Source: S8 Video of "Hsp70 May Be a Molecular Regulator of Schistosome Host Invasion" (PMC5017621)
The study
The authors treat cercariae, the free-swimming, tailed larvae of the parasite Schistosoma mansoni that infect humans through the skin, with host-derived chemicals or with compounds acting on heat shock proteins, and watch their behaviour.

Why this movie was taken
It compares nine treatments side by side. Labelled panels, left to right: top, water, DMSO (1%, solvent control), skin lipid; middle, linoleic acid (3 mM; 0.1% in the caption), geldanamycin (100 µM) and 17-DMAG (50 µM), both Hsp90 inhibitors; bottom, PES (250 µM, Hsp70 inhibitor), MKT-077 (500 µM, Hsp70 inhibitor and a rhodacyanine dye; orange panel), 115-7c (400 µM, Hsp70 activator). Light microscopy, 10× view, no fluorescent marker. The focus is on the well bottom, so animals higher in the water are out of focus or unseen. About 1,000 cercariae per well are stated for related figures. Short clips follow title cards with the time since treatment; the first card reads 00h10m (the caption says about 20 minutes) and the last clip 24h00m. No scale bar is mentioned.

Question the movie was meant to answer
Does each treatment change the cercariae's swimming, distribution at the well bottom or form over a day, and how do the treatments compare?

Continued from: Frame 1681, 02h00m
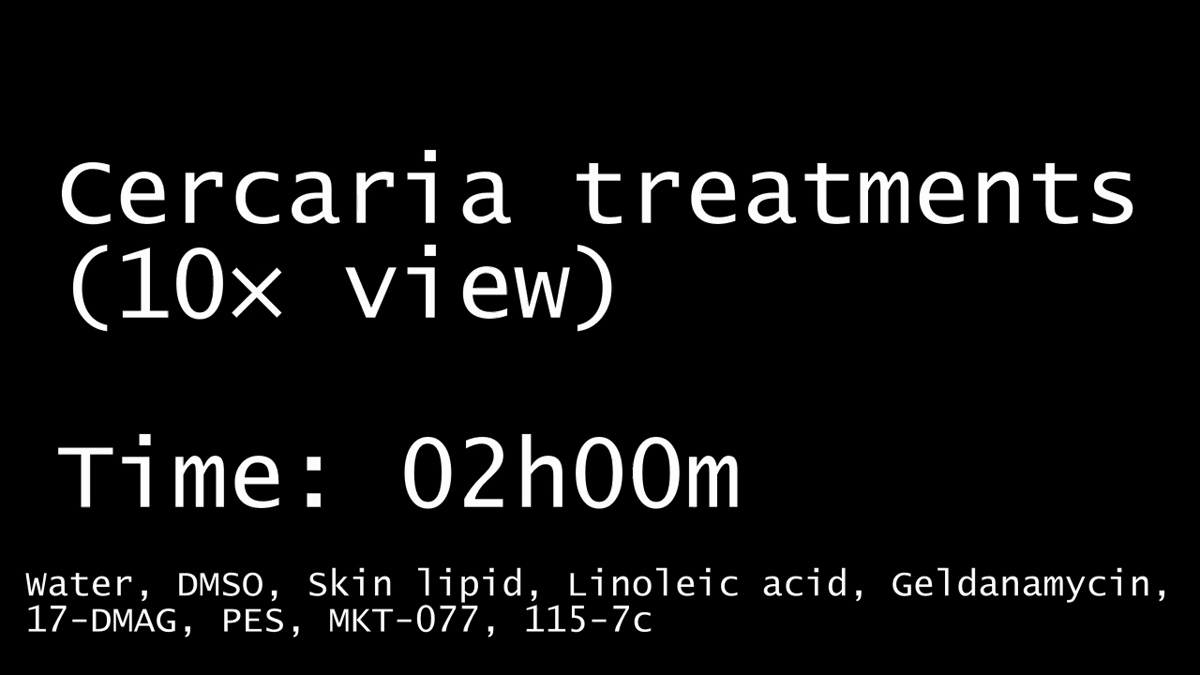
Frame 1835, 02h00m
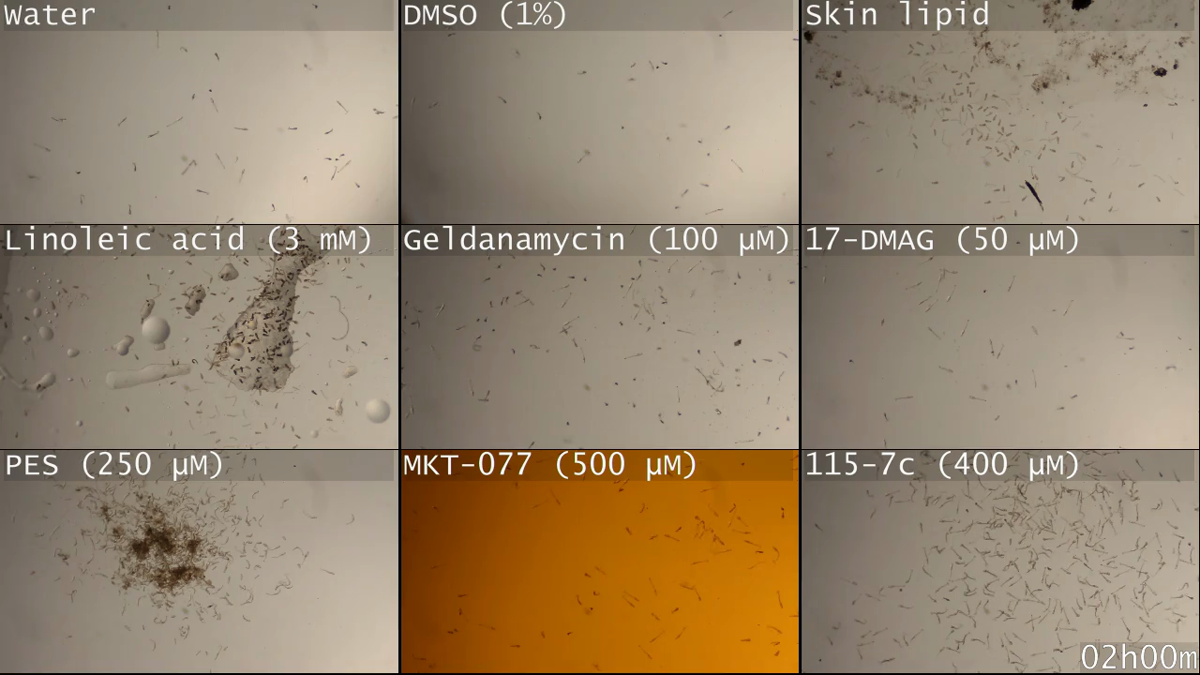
PES larvae have begun to lose their tails. At one hour the loose larvae round the clumps mostly had them; now short, bare bodies and separate thin, curved strands lie between larvae that are still whole. The clumps themselves persist, so here aggregation came first and tail loss followed, without any added skin lipid. That could mean PES triggers part of transformation, or that injured larvae drop their tails.

Linoleic acid larvae have moved further into the tailless state. Short, dark bodies crowd over the oil film, while pale strands lie mostly outside it. This sorting favours heads that crawl to the lipid or grip it with their suckers, although sticky secretion could also hold them and pale tails are harder to see against oil. In skin lipid, separate short bodies and loose tails are now plain beside the clumps.

115-7c larvae are more crowded than at one hour and many are now bent, but they stay unclumped and mostly tailed.

Geldanamycin now has more larvae on the bottom than 17-DMAG, perhaps from slowly reduced swimming; the difference could reflect dose, uptake or chance, and does not yet show a shared Hsp90 effect. Water and DMSO remain sparse.

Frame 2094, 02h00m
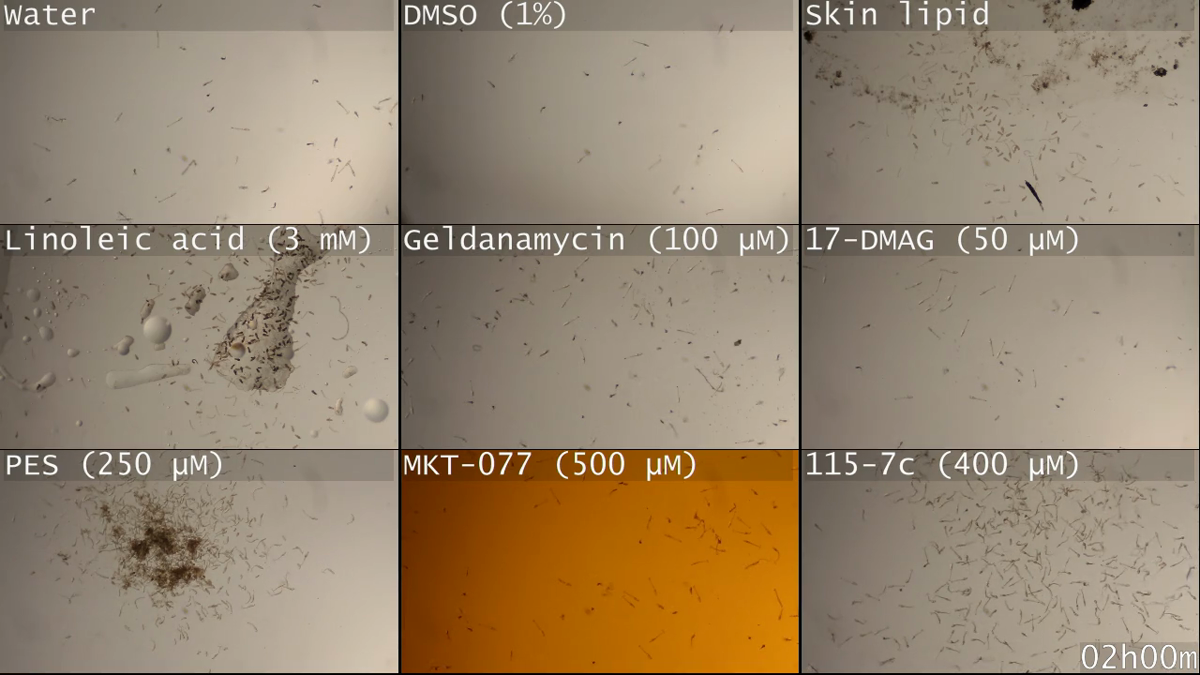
Geldanamycin and MKT-077 larvae still move after two hours, so neither chaperone inhibitor has paralysed them. In geldanamycin, one larva swims right across the field on a corkscrew path and many others turn or shift, while some long larvae stay put. Tail-driven swimming therefore survives, which weakens my suggestion that reduced swimming explains the larger number on the bottom.

MKT-077 larvae turn, bend and reshuffle within a loose group. In other cells this cationic dye accumulates in mitochondria and can impair respiration (PMC3355126), so continued movement suggests that enough ATP still reaches the muscle. The tegument may limit uptake, or stored glycogen may sustain glycolysis.

PES larvae are slowing. The loose larvae still bend, but movement in the well is roughly a quarter of that at forty minutes, so the early writhing was not sustained. Spent energy stores, failing nerve or muscle, and the quiet that follows tail loss are all possible.

115-7c larvae show no such fading: the crowd turns and bends as vigorously as before without sticking together. Linoleic acid bodies barely change and skin lipid bodies are nearly as still, with no new wave of tail loss evident. Adhesion and transformation thus progress too slowly to show in this clip, whereas muscle activity does show.

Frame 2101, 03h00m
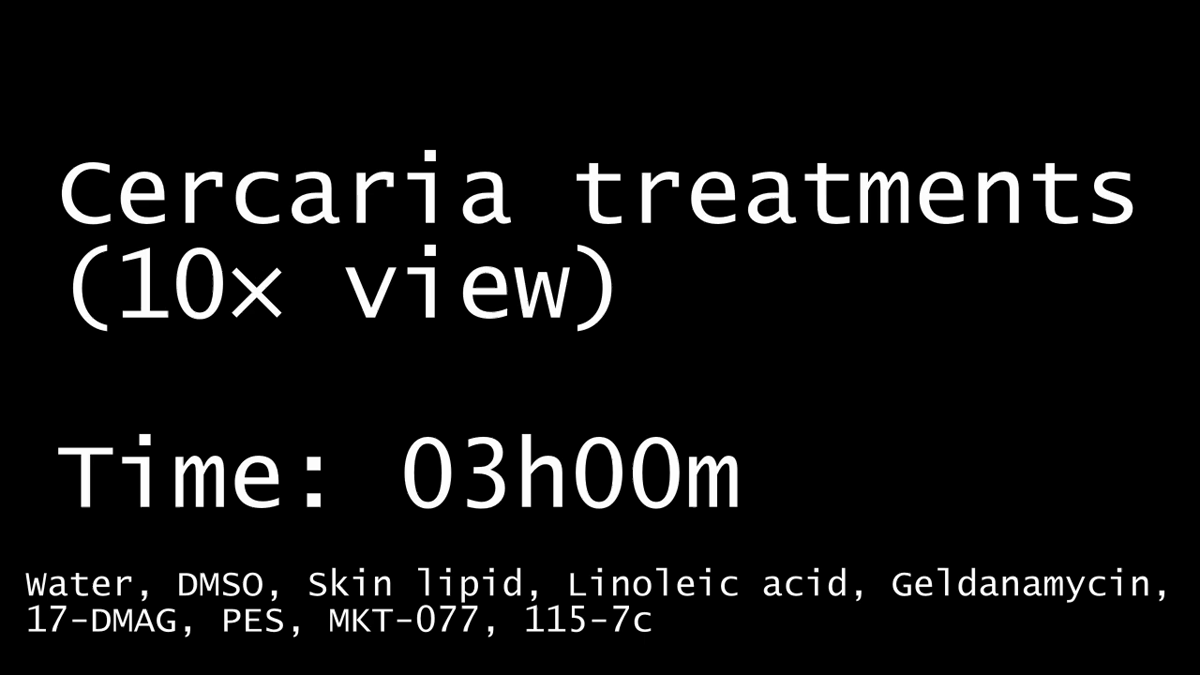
This frame is only a title card reading 03h00m, so no larvae are visible and the hour since the last clip was not shown.

The tailless linoleic acid bodies probably face a new risk in this gap. In other work, transforming larvae shed their glycocalyx and become intolerant of fresh water, because the remodelled tegument suits the salt level of host tissue. If these wells hold fresh water, as the water control suggests, successful transformation could itself lead to swelling, stillness and death. Damage by the 3 mM acid could end the same way, so loss of movement there would not tell the two apart.

At two hours, larvae in geldanamycin, MKT-077 and 115-7c still moved, and PES clumps still held. Fading movement in any of these wells, but not in water or DMSO, would point to a slow drug effect rather than ordinary energy use.

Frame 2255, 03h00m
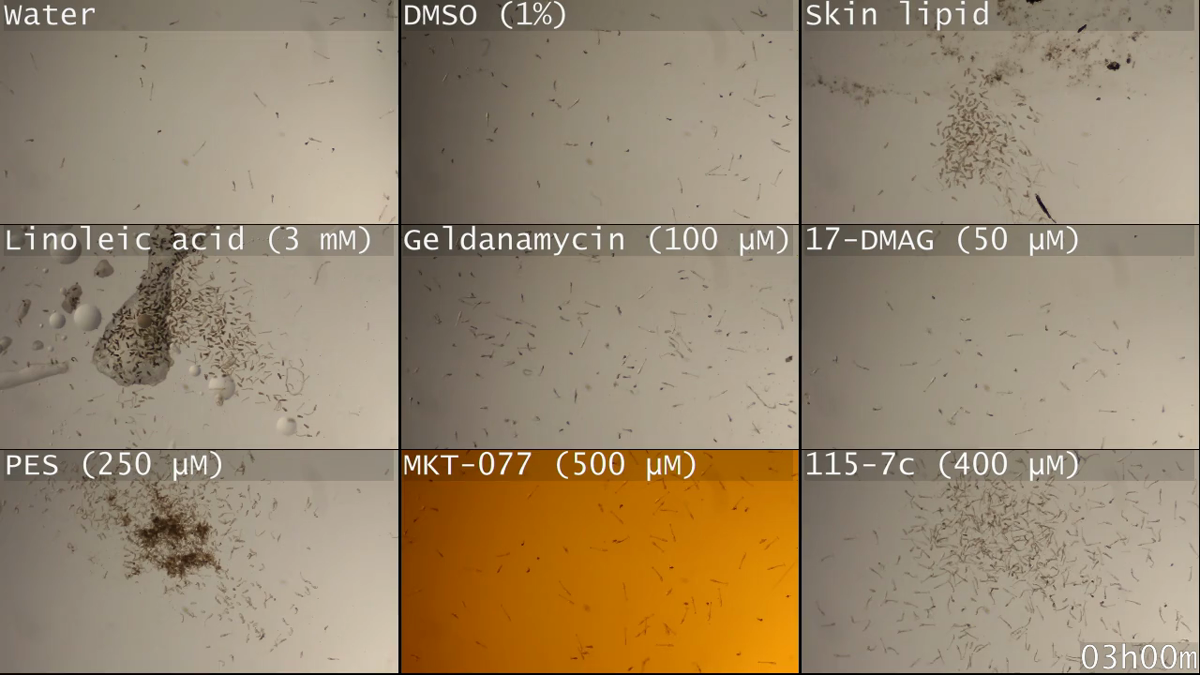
Linoleic acid bodies still look intact about three hours into treatment, so the fresh-water damage I raised has not visibly destroyed them. Most are short, dark, separate ovals, as expected of tailless heads, with scattered pale strands, probably tails. Many lie beside the oil film as well as over it, which weakens my idea that heads stay only by gripping the lipid; dissolved acid could also act at a distance, or the bodies may have crept or drifted off. Early swelling or death could be missed here. Skin lipid larvae form a similar patch of short bodies with loose tails at its edge, strengthening the case for a shared host-cue response.

PES larvae remain in a dense, tangled aggregate, so adhesion has lasted more than two hours. Beside it, short bare bodies and loose tails lie among larvae that are still whole, so tail loss is continuing there too, more slowly and less completely than in the lipids. 115-7c larvae have drawn into a denser crowd, many of them bent, but most are still long and none are clumped. Geldanamycin again has more larvae on the bottom than 17-DMAG, so that difference persists, though unequal loading remains possible. MKT-077 larvae stay dispersed and mostly long, without evident mass tail loss.

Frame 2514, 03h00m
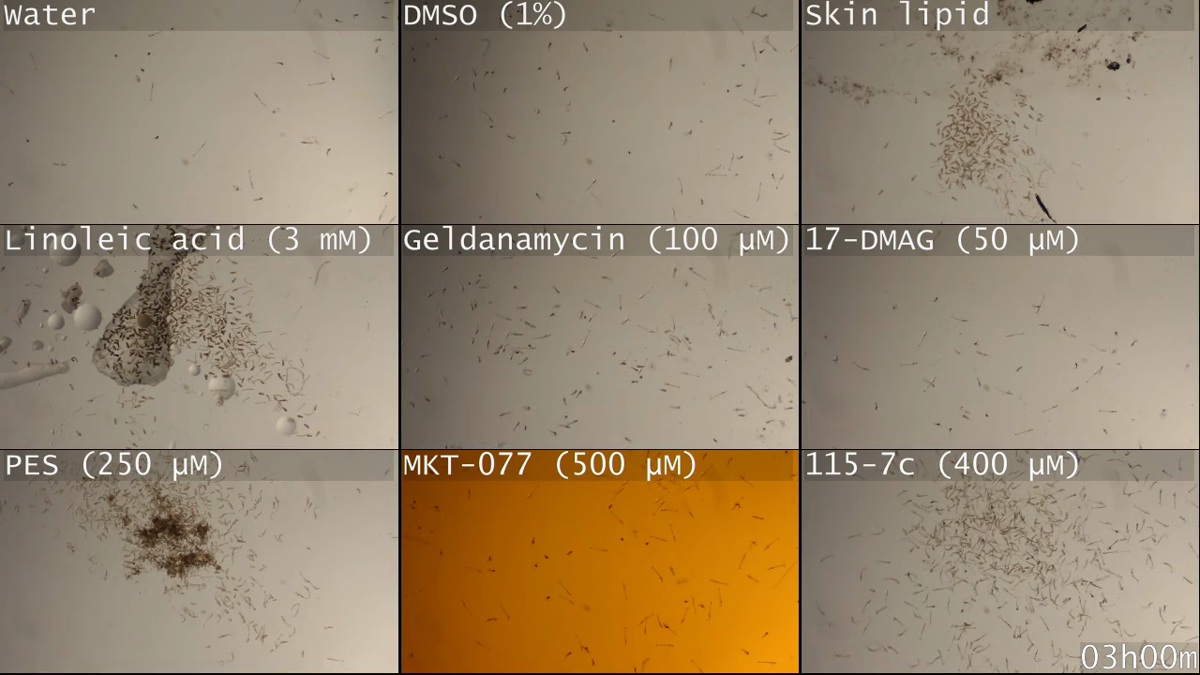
PES larvae have almost stopped moving. At twenty minutes they were the most active of all; now the clumps hold and the loose larvae and bare bodies around them barely shift, while larvae in water and DMSO still move. Arrest has therefore come on over two to three hours and alongside tail loss, so exhausted energy stores, damage, or the quiet of transformed heads could each explain it.

Geldanamycin larvae, by contrast, still swim three hours into Hsp90 inhibition. Several cross the field on corkscrew paths and many more turn in place, while some long larvae rest. In 17-DMAG one larva swims in tight circles. Tail muscle and its control are therefore working in both Hsp90 inhibitors.

MKT-077 larvae also swim across the field while others rest, so any block of mitochondrial respiration is still not enough to stop muscle. The 115-7c crowd is now the most active, turning and bending without clumping, which argues against sedation.

Linoleic acid bodies keep their places. Skin lipid bodies shift slightly, partly together, which looks more like slow drift than separate creeping. Such limited movement cannot separate healthy transformation from failing, damaged larvae.

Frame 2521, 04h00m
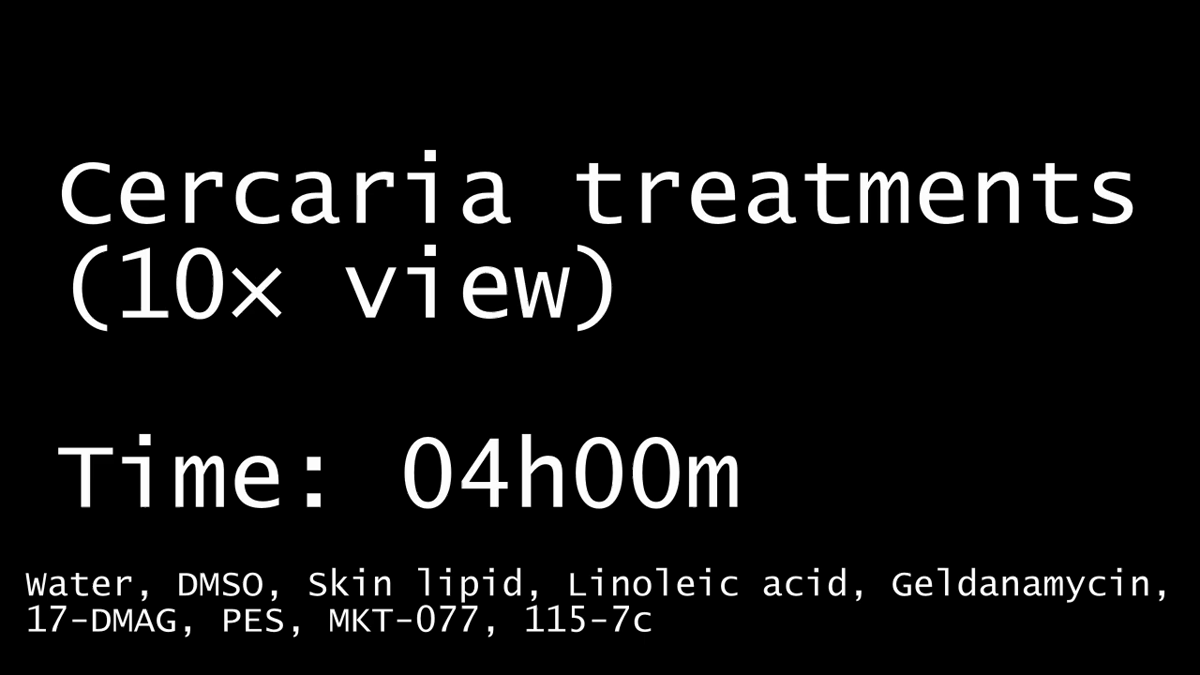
The larvae's state at four hours cannot be judged yet, because this frame is only a title card and the hour since the last clip was not shown.

That hour could allow slow, indirect effects of Hsp90 inhibition. In other cells, geldanamycin frees the transcription factor HSF1 from Hsp90, and the cells then make more Hsp70, which can partly protect them. Cercariae, however, transcribe little before they transform, and their heads make almost no detectable new protein, although their tails still do (PMC6816793). This compensation may therefore be weak here, especially in the head. Loss of movement in both geldanamycin and 17-DMAG, but not DMSO, would favour a shared Hsp90 effect; a change in geldanamycin alone would leave dose, uptake or off-target toxicity open.

At three hours PES larvae were clumped and nearly still while 115-7c larvae stayed loose and active, so the next clip can test whether that contrast lasts.

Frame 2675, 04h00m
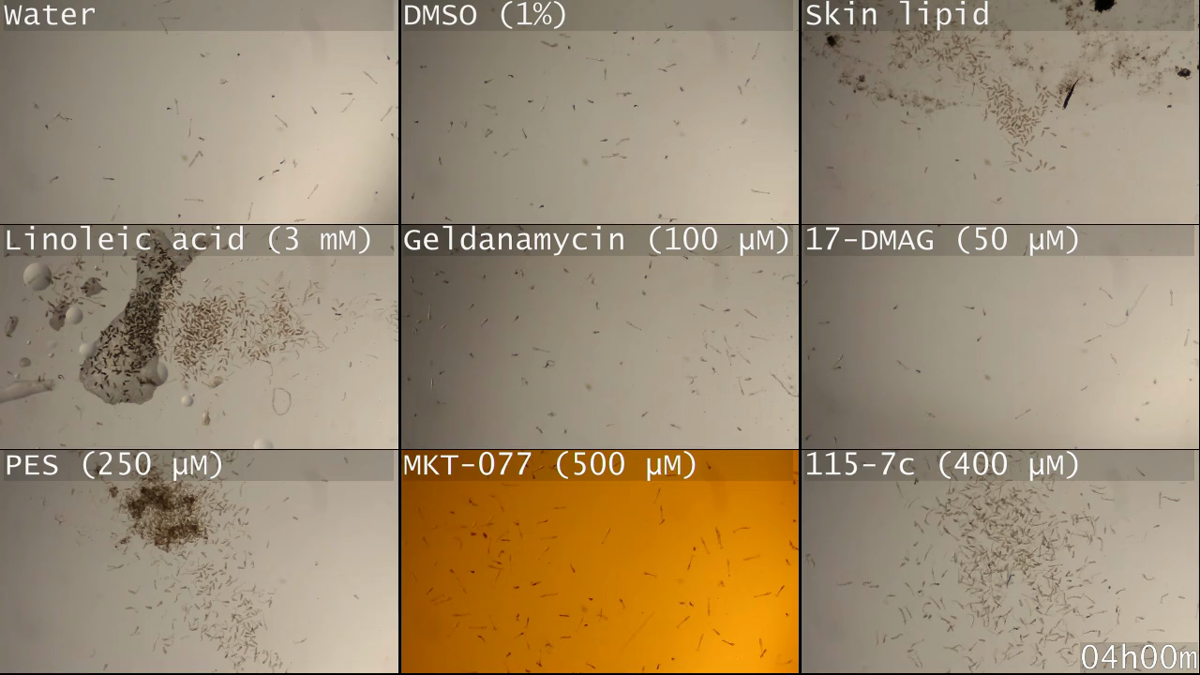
Tail loss now marks PES as well as the host lipids. Beside its dense clump, PES has a loose trail made largely of short, bare bodies with thin, curved strands between them, so heads and tails have separated, and some bodies lie free of the aggregate. Adhesion and tail loss thus occur in the same well, which weakens my earlier view of them as separate responses.

In linoleic acid, the bodies remain short, separate, intact ovals, crowded over the oil film and in a broad patch beside it, with thin, pale strands, probably shed tails, mainly toward the patch edges. There is no mass disintegration, though shape alone cannot show whether these heads are alive. Skin lipid larvae form a matching patch of short bodies.

115-7c larvae stay crowded and unclumped. Many are still long, but short, bare bodies are now mixed among them, so tail loss has probably begun here too, hours later than in the lipids.

Geldanamycin still has more larvae on the bottom than 17-DMAG, but DMSO is also fairly well populated, so I gave that difference too much weight: it may be ordinary variation in loading or resting. MKT-077 larvae remain dispersed and mostly long, evidently keeping their tails.

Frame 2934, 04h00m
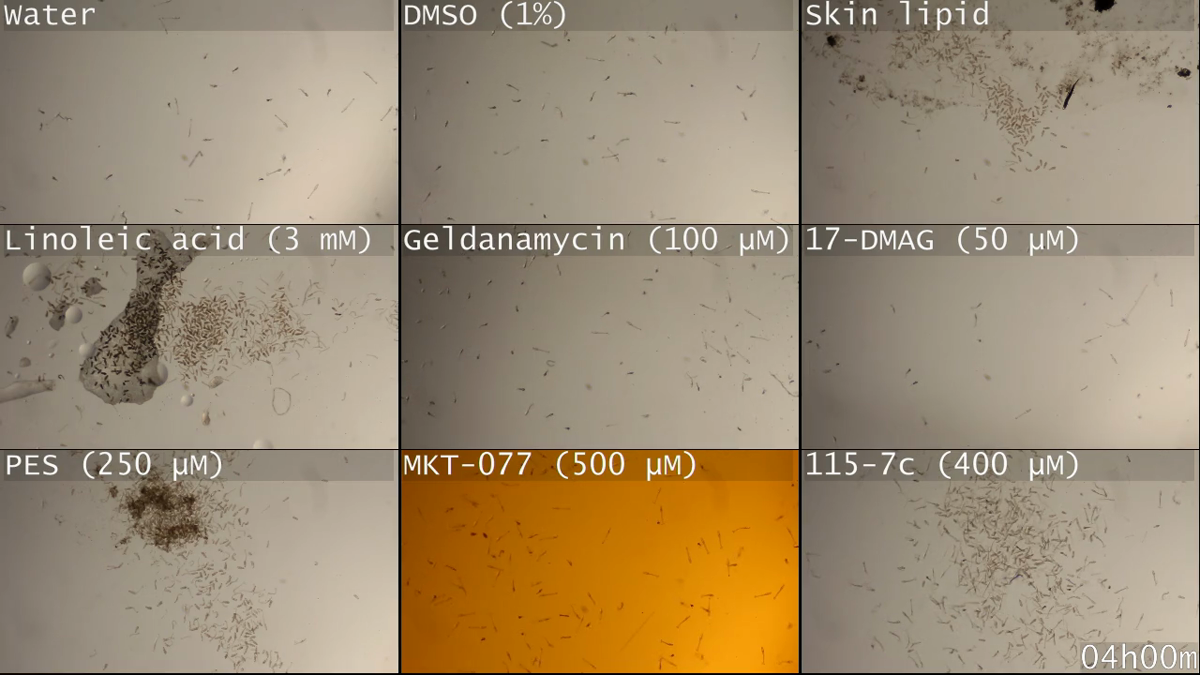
PES and 115-7c larvae now sit at opposite extremes of movement. PES larvae, both in the clump and in the trail of bare bodies, are essentially motionless, completing the decline from the intense writhing of the first half hour. 115-7c larvae are still the most active, turning and shifting all through a loose crowd that holds its general extent. An Hsp70 inhibitor and an activator thus differ at this time, though off-target effects could produce the same contrast.

Four hours of Hsp90 inhibition have not abolished movement. In geldanamycin, larvae swim along corkscrew paths, as they do in DMSO. In 17-DMAG, several short, dark larvae pivot or lengthen near their starting places, as if anchored by a sucker, while long larvae stay fixed; water shows the same mixture. Muscle proteins already in place may keep working even if Hsp90 clients are failing, or too little drug may have entered, so survival of movement does not show that Hsp90 is unaffected.

MKT-077 larvae also swim and reposition, so they retain usable energy and contractile muscle. Linoleic acid and skin lipid bodies stay still; quiet survival and slow damage remain indistinguishable there.

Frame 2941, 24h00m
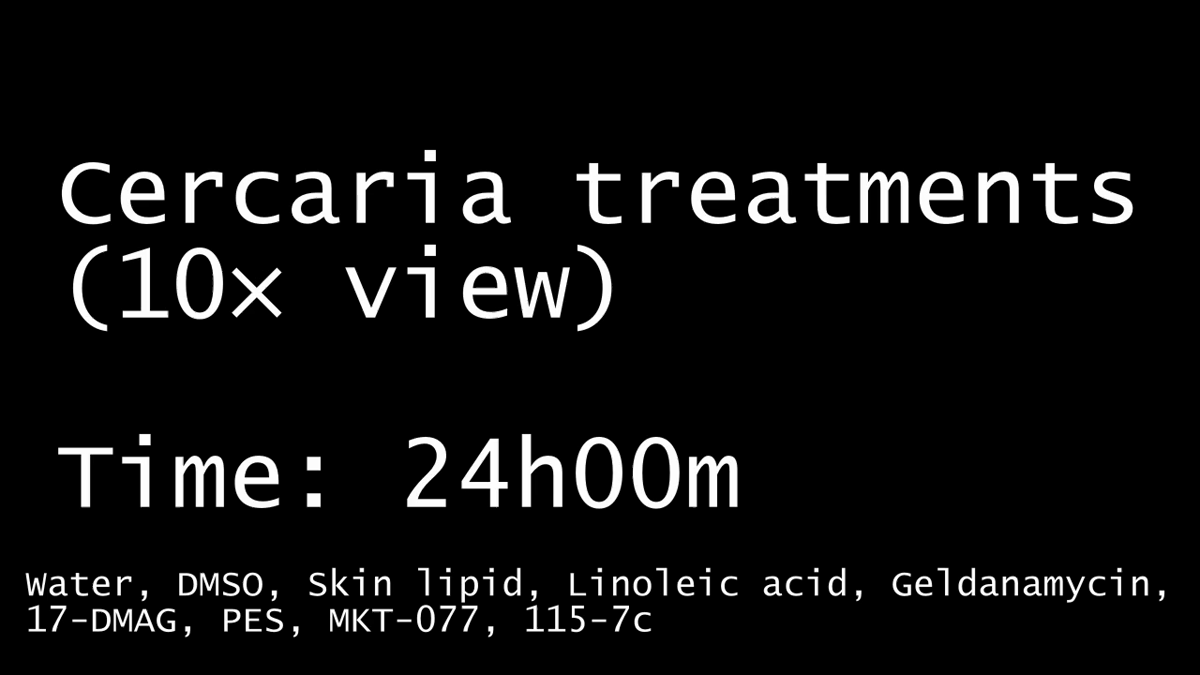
The larvae's state at 24 hours cannot be judged yet, because this frame is only a title card and the 20 hours since the last clip were not shown.

Over that gap, energy supply probably becomes decisive even without a drug. In other work, cercariae live on stored glycogen, swimming drains the tail's share fastest, and most are exhausted or dead after roughly a day or two. Water and DMSO larvae may therefore settle, stop moving or even lose tails by themselves, so the same changes in a treated well would no longer show a drug effect unless they exceed the controls.

Tailless heads in linoleic acid had given up costly swimming by four hours, but fresh water and the acid may have damaged them since. Slow loss of Hsp90 clients, or of mitochondrial function in MKT-077, has also had far longer to act. Disintegration, or tail loss confined to treated wells, would be more telling than stillness.

